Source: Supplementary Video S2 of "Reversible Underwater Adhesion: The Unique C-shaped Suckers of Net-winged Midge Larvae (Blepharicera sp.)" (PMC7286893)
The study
The authors collected larvae of Blepharicera sp. (Diptera) from fast-flowing streams in Taiwan. They examined the larvae's attachment organs by light and electron microscopy, filmed living larvae, and tested how well they hold on to different substrates.

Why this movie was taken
It is one of the clips documenting how a living larva moves over a surface. The larva is wild-caught and seen from its ventral side. According to the paper, this side bears six sucker discs, each with a central hole, along with gills, and there are prolegs on both sides of the body. There is one panel and no fluorescent marker; colours are those of ordinary light imaging. The paper describes filming with a CCD camera on a stereomicroscope (8x to 56x) and with a digital camera; which was used here is not stated. Many frames are repeats (446 frames, about 149 distinct). There is no clock or scale bar. The exact video number, and whether any stimulus was applied, are not certain.

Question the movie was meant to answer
How do the body and the individual suckers move when the larva changes position, and in which directions does it travel?

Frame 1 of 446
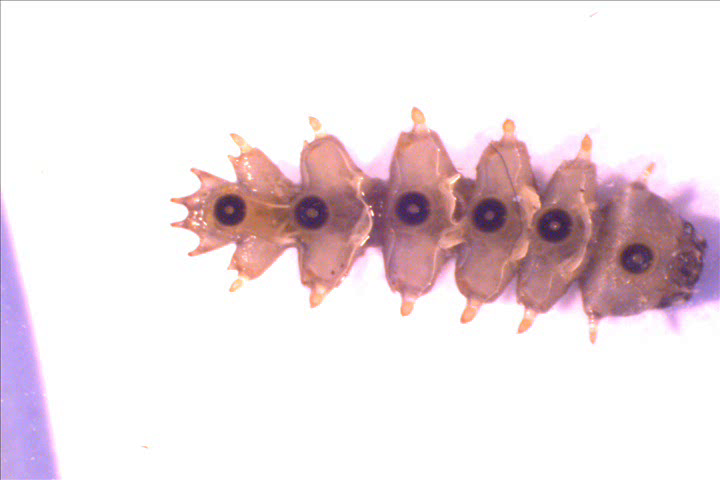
The larva is resting or between steps, with its ventral side toward us and all six suckers presented as round, face-on discs. That suits discs lying flat on a transparent surface, but one frame cannot show which are sealed. The head, with dark mouthparts, lies at the blunt end of a broad cephalothorax that carries the first sucker. Behind it come segments joined by narrow waists, each with a sucker on the midline and a pair of prolegs with amber tips, and finally a tapering, spiny rear end. Pale folds beside the midline may be gills.

In blepharicerid larvae generally, muscles pull on a piston behind each disc's central opening, lowering the pressure beneath a sealing rim, so the animal can graze in torrents without being swept away. To move, it must break some seals while others hold. Known larvae creep forward slowly, or swing one end sideways while the other anchors.

The movie tests which suckers release, in what order, and where the body then goes. Already the body is not uniform: the waist between the fourth and fifth suckers is stretched, the segments behind the cephalothorax are crowded, and the front end curves off the axis. Body-wall muscle has probably set this posture during an earlier step.

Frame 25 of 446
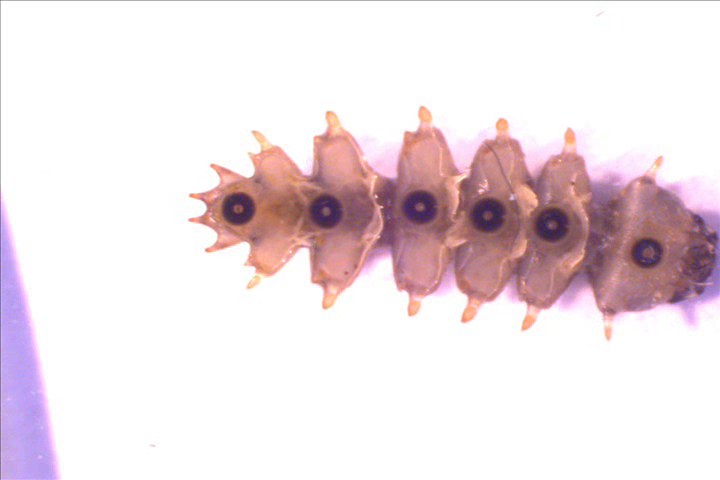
The larva is shifting its anchorage unevenly, with little net travel: individual segments move in turn while others hold. The fifth sucker steps forward first, quickly, closing some of the stretched waist behind the fourth and widening the gap to the sixth, so its seal must have loosened enough to slide or lift. The second and third suckers then draw back toward the fourth, while the cephalothorax swings sideways toward the body axis and its waist lengthens. The third, second and first suckers therefore cannot all have stayed fixed.

Relative to specks probably lying on the surface, the fourth and sixth suckers barely move, making them the likeliest anchors; those specks drift themselves, so this is tentative. The tail tip pulls in toward the sixth sucker, suggesting that the body wall can shift around a seated disc. Longitudinal muscles are probably shortening the mid-body, while hemolymph pressure may extend the front waist. No seal or piston action is directly visible.

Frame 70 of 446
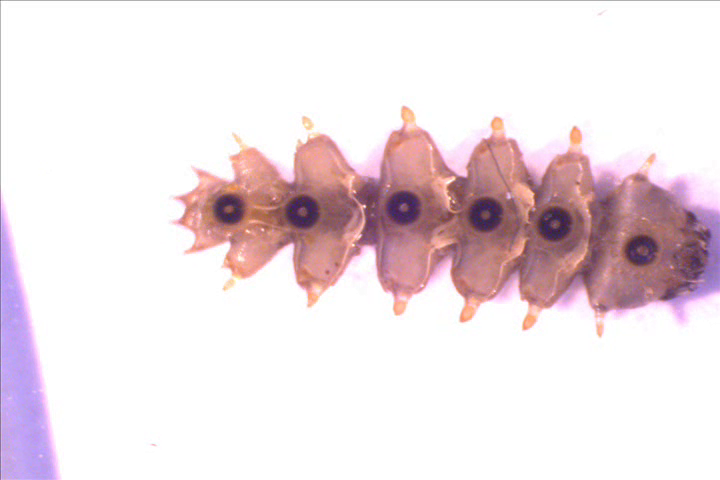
The larva is now backing up, tail first, by a wave of single-sucker steps that runs from mid-body to the rear. The fourth sucker steps back first and closes on the fifth. The fifth then jumps back toward the sixth, reopening the waist behind the fourth. Last, the sixth shifts back and the first begins to follow. The second and third suckers hold almost still, so neighbours probably keep the larva anchored while each disc breaks its seal.

The spiny tail extends rearward before the sixth disc moves, supporting the idea that the body wall can stretch over a seated sucker. Each segment probably shortens by longitudinal muscle and is re-extended by hemolymph pressure.

The fourth sucker's earlier anchoring was therefore temporary, and the earlier retreat of the third and second may have begun this wave. Glistening folds and altered proleg tips on the rear segments suggest that their ventral surface tilts or lifts, but seal release itself is not visible.

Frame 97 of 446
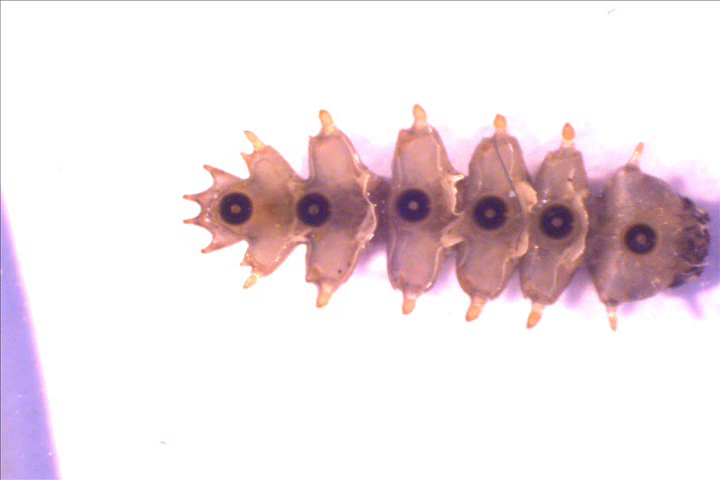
The larva is finishing its backward step: the rear end anchors while the front is drawn up behind it. Measured against specks on either side of the body, the sixth sucker makes one last small move tailward, and then the fourth and fifth hold almost still. Those held discs and the specks shift headward together in the later part of the interval, so the surface itself is probably being displaced and the specks probably lie on it.

The cephalothorax moves gradually back and sideways toward the body axis, by about a third of a disc width each way, crowding against the second segment. Only near the end does the second sucker step back, followed closely by the third, narrowing the gap to the fourth and partly reopening the front waist. Along the front the order therefore runs from head to tail: first, second, third. The second and third probably held as anchors until the rear was secure, and their release after the first looks like the start of another front-to-rear wave.

The rear segments also settle: their glistening folds smooth out and the fifth pair of prolegs swings forward although its disc stays put, further evidence that body wall moves around a seated sucker. Muscle probably shortens the front waist. Glints on the first two discs fade, perhaps from tilting, but that does not establish seal release.

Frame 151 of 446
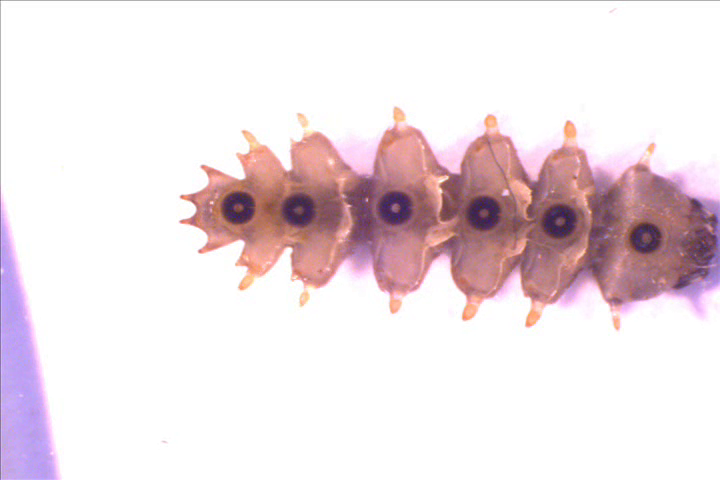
The larva carries a second backward wave from the front toward the rear, so the last step was not the end of its retreat but one cycle in a repeating backward gait. While the first sucker eases slightly headward and the second barely moves after its earlier step, the third slips tailward by about a quarter of a disc width. The fourth follows by more than half a disc width, and then the fifth jumps a similar distance toward the sixth, which stays almost fixed against the specks. Each disc starts about as its forward neighbour is finishing, continuing the head-to-tail order in which the front was drawn up. The sixth disc and the front discs are the likeliest anchors.

The waist behind the fourth sucker narrows as that disc arrives, then reopens when the fifth leaves, while slack passes forward as wider gaps between the second, third and fourth. Longitudinal muscle and hemolymph pressure probably drive these changes.

The fourth disc's central glint shifts off-centre as it steps, and the fifth segment's prolegs turn pale and slender, both suggesting tilting or lifting. The tail tip reaches slightly backward, although its sucker has not yet followed.

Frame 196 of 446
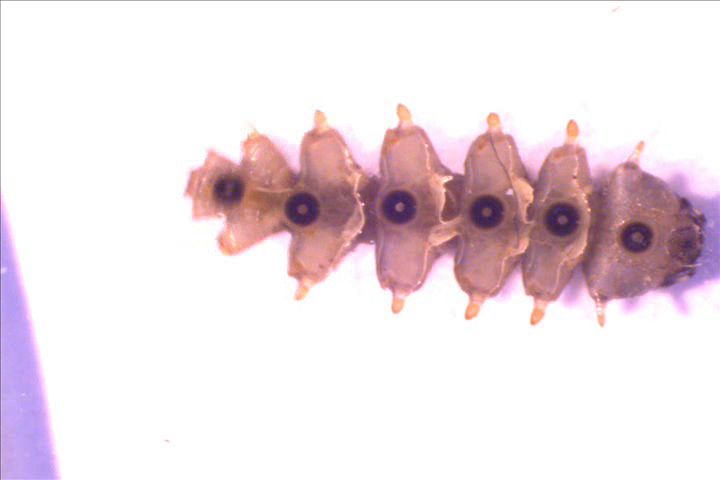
The larva carries its backward wave into the tail, then draws its head in: the sixth sucker jumps about half a disc width tailward and a third sideways while the other five hold. The disc smears during this jump and is sharp and face-on again soon afterwards, so it may briefly tilt or leave the surface. Longitudinal creases appear in the cuticle between the fifth and sixth discs, probably because the hind segments twist. The fifth segment, meanwhile, settles, and its pale, slender prolegs become full and amber again. With the rear reset, the first sucker moves back toward the second by about a third of a disc width while the second and third still hold, as in the earlier cycle. Keeping four neighbouring discs in place probably leaves enough grip for each end to move freely.

At the end, the tail moves abruptly again, sideways in the same direction and slightly headward, so it has begun to swing as well as retreat. Its spines foreshorten and its prolegs blur along with the sixth disc, while the fifth stays sharp. Blur alone shows only speed or loss of focus, but with the foreshortening it suggests that the rear is tilting off the surface, the strongest hint so far of a fully released sucker. The fifth and fourth are its likeliest anchors.

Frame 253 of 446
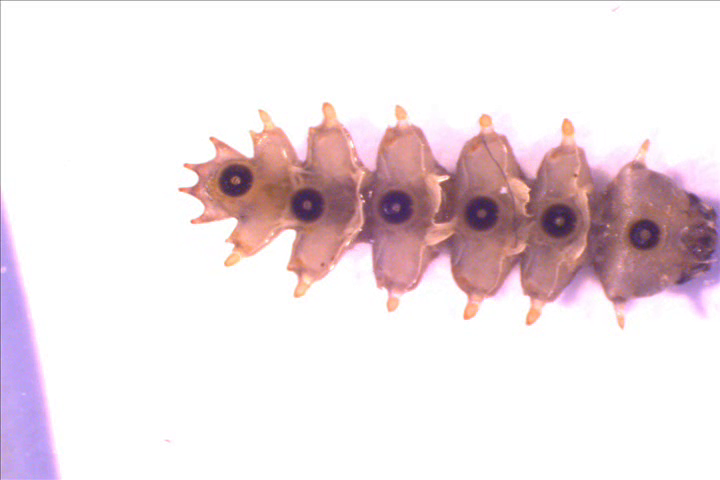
The larva sets its rear down again and lets a weaker backward wave pass along the front and middle discs, while its front end eases headward instead of following. The sixth sucker quickly comes back into focus as a sharp, face-on disc, slightly nearer the fifth and off to one side, with the tail spines spread. This recovery supports the earlier idea that the tail had tilted off the surface.

The second sucker slips tailward first, by about a quarter of a disc width. The third drifts back more slowly and the fourth edges back last, by only about a tenth, so the order again runs from front to rear but each step is smaller than in the earlier cycles. These moves look more like sliding than lifting and replanting, although body tilt could contribute. Meanwhile the first creeps steadily headward by roughly a quarter of a disc width, lengthening the front waist; hemolymph pressure probably pushes it out. The fifth holds until late and is the likeliest anchor, with the fourth until it slips.

Near the end the second and fifth edge headward, with brighter central glints on the second and fourth that may reflect tilting or a piston adjustment. The specks stay still, so these opposing shifts belong to the larva. They suggest a fading retreat and repositioning, not yet forward walking.

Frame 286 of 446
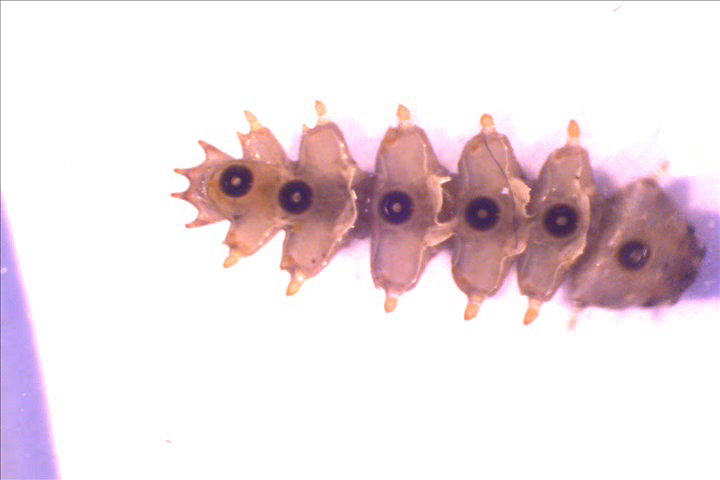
The larva's weak backward wave reaches the fifth sucker, and then the front end comes free and swings sideways. The fifth moves first, shifting by about half a disc width, mostly tailward but also toward the side to which the tail has already swung, and then settles. Its segment's prolegs turn pale and slender during the step and regain their amber fullness afterwards, as before. The sixth disc does not follow this time: it stays put while the tail spines and prolegs extend tailward around it, again showing body wall moving over a seated sucker.

With the second to sixth discs nearly still, the first sucker's centre darkens and its glints change before the disc moves, possibly marking piston adjustment or seal loosening. The cephalothorax then swings quickly sideways and tailward. Its disc and prolegs blur while the second segment stays sharp, and the mouthparts tip out of view, so the front has probably lifted off. Asymmetric muscle contraction across the front waist could drive this. The earlier headward easing now looks more like preparation for repositioning than forward walking.

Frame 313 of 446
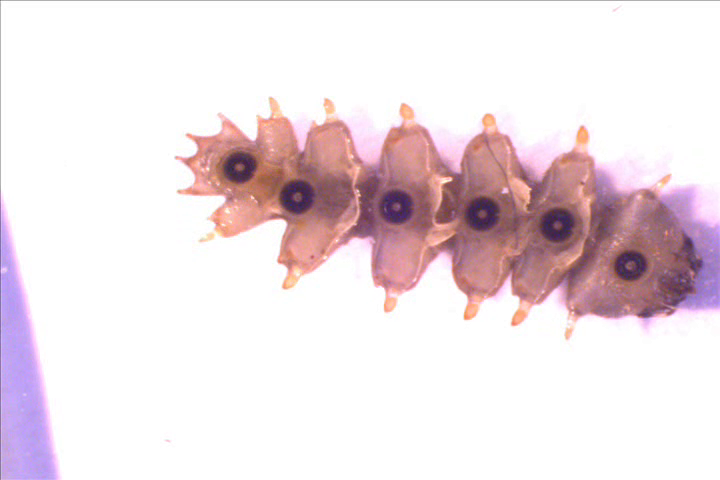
The larva replants its front end, then frees its tail, so the two ends appear to take turns while the middle anchors. The first disc and mouthparts quickly return to focus as the cephalothorax finishes swinging sideways and holds its new place, which supports the earlier reading that the front had lifted. Only then does the second disc shift about a fifth of a disc width tailward and sideways, toward the line of the relocated first.

The prolegs on one side of the tail next turn pale and slender while the sixth disc still holds, suggesting that this side tilts or peels first. Late on, the tail and its disc jump sideways by nearly half a disc width, opposite to the head's swing. The third, fourth and fifth discs stay almost fixed.

Opposite displacements at the two ends turn the body about this anchored middle, probably through asymmetric contraction of longitudinal muscles. This is a change of heading rather than simple retreat, although whether any seal broke remains unseen.

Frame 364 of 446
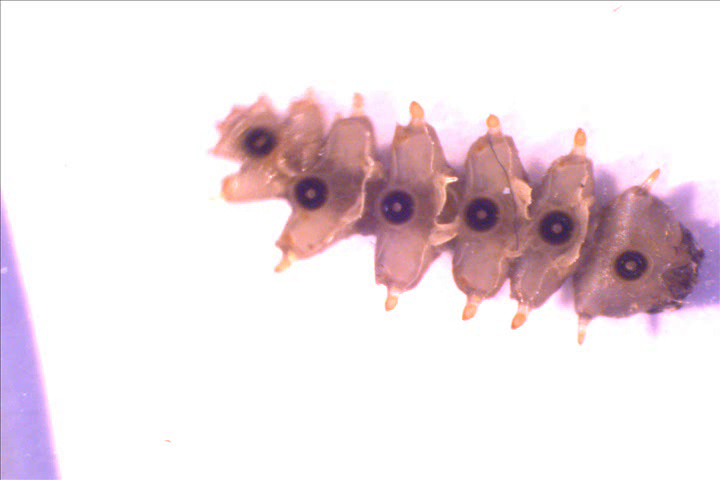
The larva draws its hind end headward while continuing to swing it sideways, so this is repositioning around the anchored middle rather than another backward step. The fifth disc goes first, creeping toward the fourth by about a third of a disc width, mostly early, without blurring. That fits a loosened seal sliding, while the sixth disc holds. The fifth segment's pale, slender proleg fills out and turns amber as the movement slows, as in earlier steps.

Only at the end does the tail move abruptly: the sixth disc shifts headward and sideways by nearly a disc width. Its spines foreshorten and its prolegs blur while the fifth disc stays sharp, again suggesting a lifted rear, perhaps from stronger contraction of the hind longitudinal muscles on one side.

The third and fourth discs barely move and are the likeliest anchors. At the front, the first disc stays put as the prolegs of the cephalothorax rotate slowly around it, probably straightening that segment by body-wall twisting over a seated sucker.

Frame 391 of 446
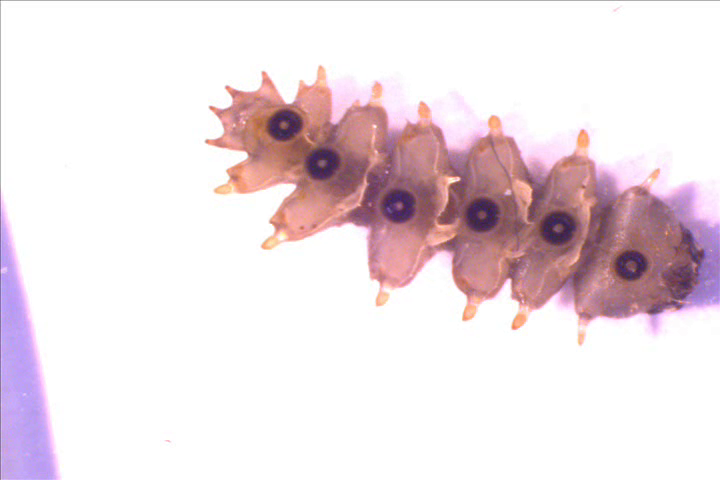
The larva completes the sideways swing of its tail and replants it, then brings the fifth segment into line behind it. The sixth disc travels nearly a disc width headward and sideways and stops early, while the tail spines sharpen and spread, fitting a lifted rear coming back to the surface. Its proleg on the outer side of the bend is still pale and slender when the disc stops, then fills out and turns amber, so body-wall settling follows disc placement.

The fifth disc first moves with the tail, headward by more than half a disc width and sideways. After the sixth has stopped, the fifth keeps creeping sideways but reverses along the body, giving back about half of that headward gain. This reopens the waist behind the fourth disc and closes the one in front of the sixth. The fifth ends about a disc width from its start, mostly sideways. It stays sharp, more like sliding on a loosened seal than lifting, so it is not this step's anchor. The first to fourth discs hold almost still and probably bear the load, although the fourth segment's prolegs pivot around its seated disc.

This resembles the earlier front-end turn, in which the end disc replanted before its neighbour shifted. One-sided longitudinal muscle contraction probably bends the rear.

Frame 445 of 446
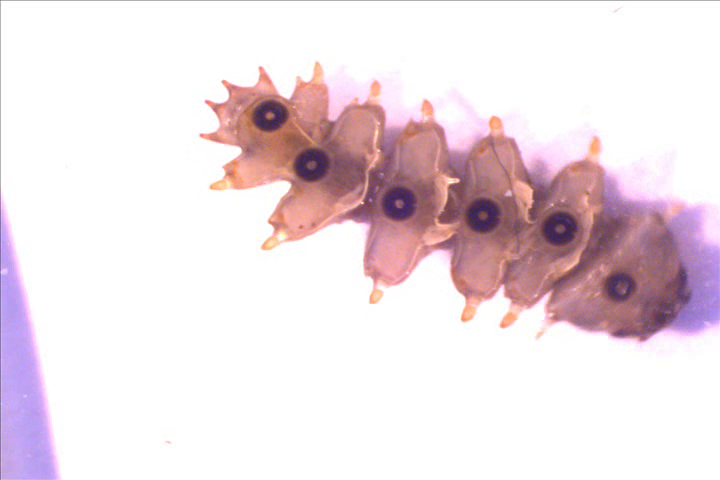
The larva steps its rear tailward again, then frees its head and swings it sideways, so the two ends once more take turns around an anchored middle. The fifth disc creeps a little, then shifts about a third of a disc width tailward and settles, staying sharp as if sliding. The sixth moves with it, smeared and tilted-looking, then swings sideways and returns as a crisp, face-on disc about half a disc width from its start. Its pale, slender proleg again fills out after the disc stops.

Only after this replanting does the cephalothorax move: its disc, prolegs and mouthparts blur as it shifts sideways by over half a disc width, probably lifted by one-sided contraction across the front waist. The second segment's prolegs pivot around its nearly still disc, which, with the third and fourth, is the likeliest anchor. The movie ends before the head visibly settles, with backward stepping and turning combined; sustained forward walking was never shown.

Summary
The larva moves by shifting one or two suckers at a time while the others hold. Longitudinal muscles and hemolymph pressure probably shorten and re-extend the waists, though neither is visible. In related blepharicerids, piston muscles lower the pressure under each disc, and a muscle-opened V-notch often opens just before a disc detaches (PMC8565926).

Times are frame numbers, as there is no clock. The larva first backs up. Successive tailward steps sweep from front to rear: second to sixth discs (7–79), first to sixth (58–169), then the first again (166–190) and a weaker wave from the second to the fifth (193–271). Net retreat is small: by 253 the third and fourth discs are about one disc width tailward against the specks, the first and sixth about 0.4. The specks drift before about 190, but discs that hold drift with them, so they probably lie on a shifting surface.

Turning overlaps the retreat. The tail jumps sideways twice (157–199). Then the head swings to the opposite side (274–292), followed by the tail (304–313, 358–373), the rear again (403–430) and the head once more, unfinished at the end. The second to fourth discs stay almost fixed from 313, leaving the body S-shaped.

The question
The movie answers this partly. Suckers move singly or in small groups. Middle discs step or slide while staying in focus, whereas the end segments sometimes blur, foreshorten and swing, as if lifted (around 160, 196, 286, 364, 420 and 445). End discs can replant before their neighbours follow (286–313).

The larva travels slightly backward, mainly before 253, then mostly turns. Frames 253, 313 and 445 show the turn clearly: the ends swing to opposite sides around stationary middle discs, tilting the line between the end discs by about 20 degrees. Forward walking never appears here. In a companion clip of this study a larva walks forward by the mirror-image sequence, sixth disc to first, in regular steps. So in both gaits the wave runs in the direction of travel. Seal release and piston movement cannot be seen, so which discs bear load is inferred.

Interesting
First, the body wall and prolegs pivot or stretch around stationary discs (for example 253–286 and 364–391). A flexible collar may let segments reposition without breaking suction. I am fairly sure of the movement, not the mechanism. Marking disc rim and cuticle, and imaging contact by frustrated total internal reflection, would test it.

Second, prolegs on moving segments often turn pale and slender, then fill out and turn amber after the disc stops. They may be extended by hemolymph pressure or pressed down to help detach the disc; tilt could also explain it. Confidence is moderate for the timing, low for the cause. Simultaneous side and ventral filming, with proleg ablation, could separate these.

Third, after 253 the two ends bend to opposite sides, alternating in time. This suggests one-sided muscle activity coordinated so that the middle anchors. The posture is clear; the control is a guess. Electromyography, or turning trials with middle discs prevented from sealing, would test it.

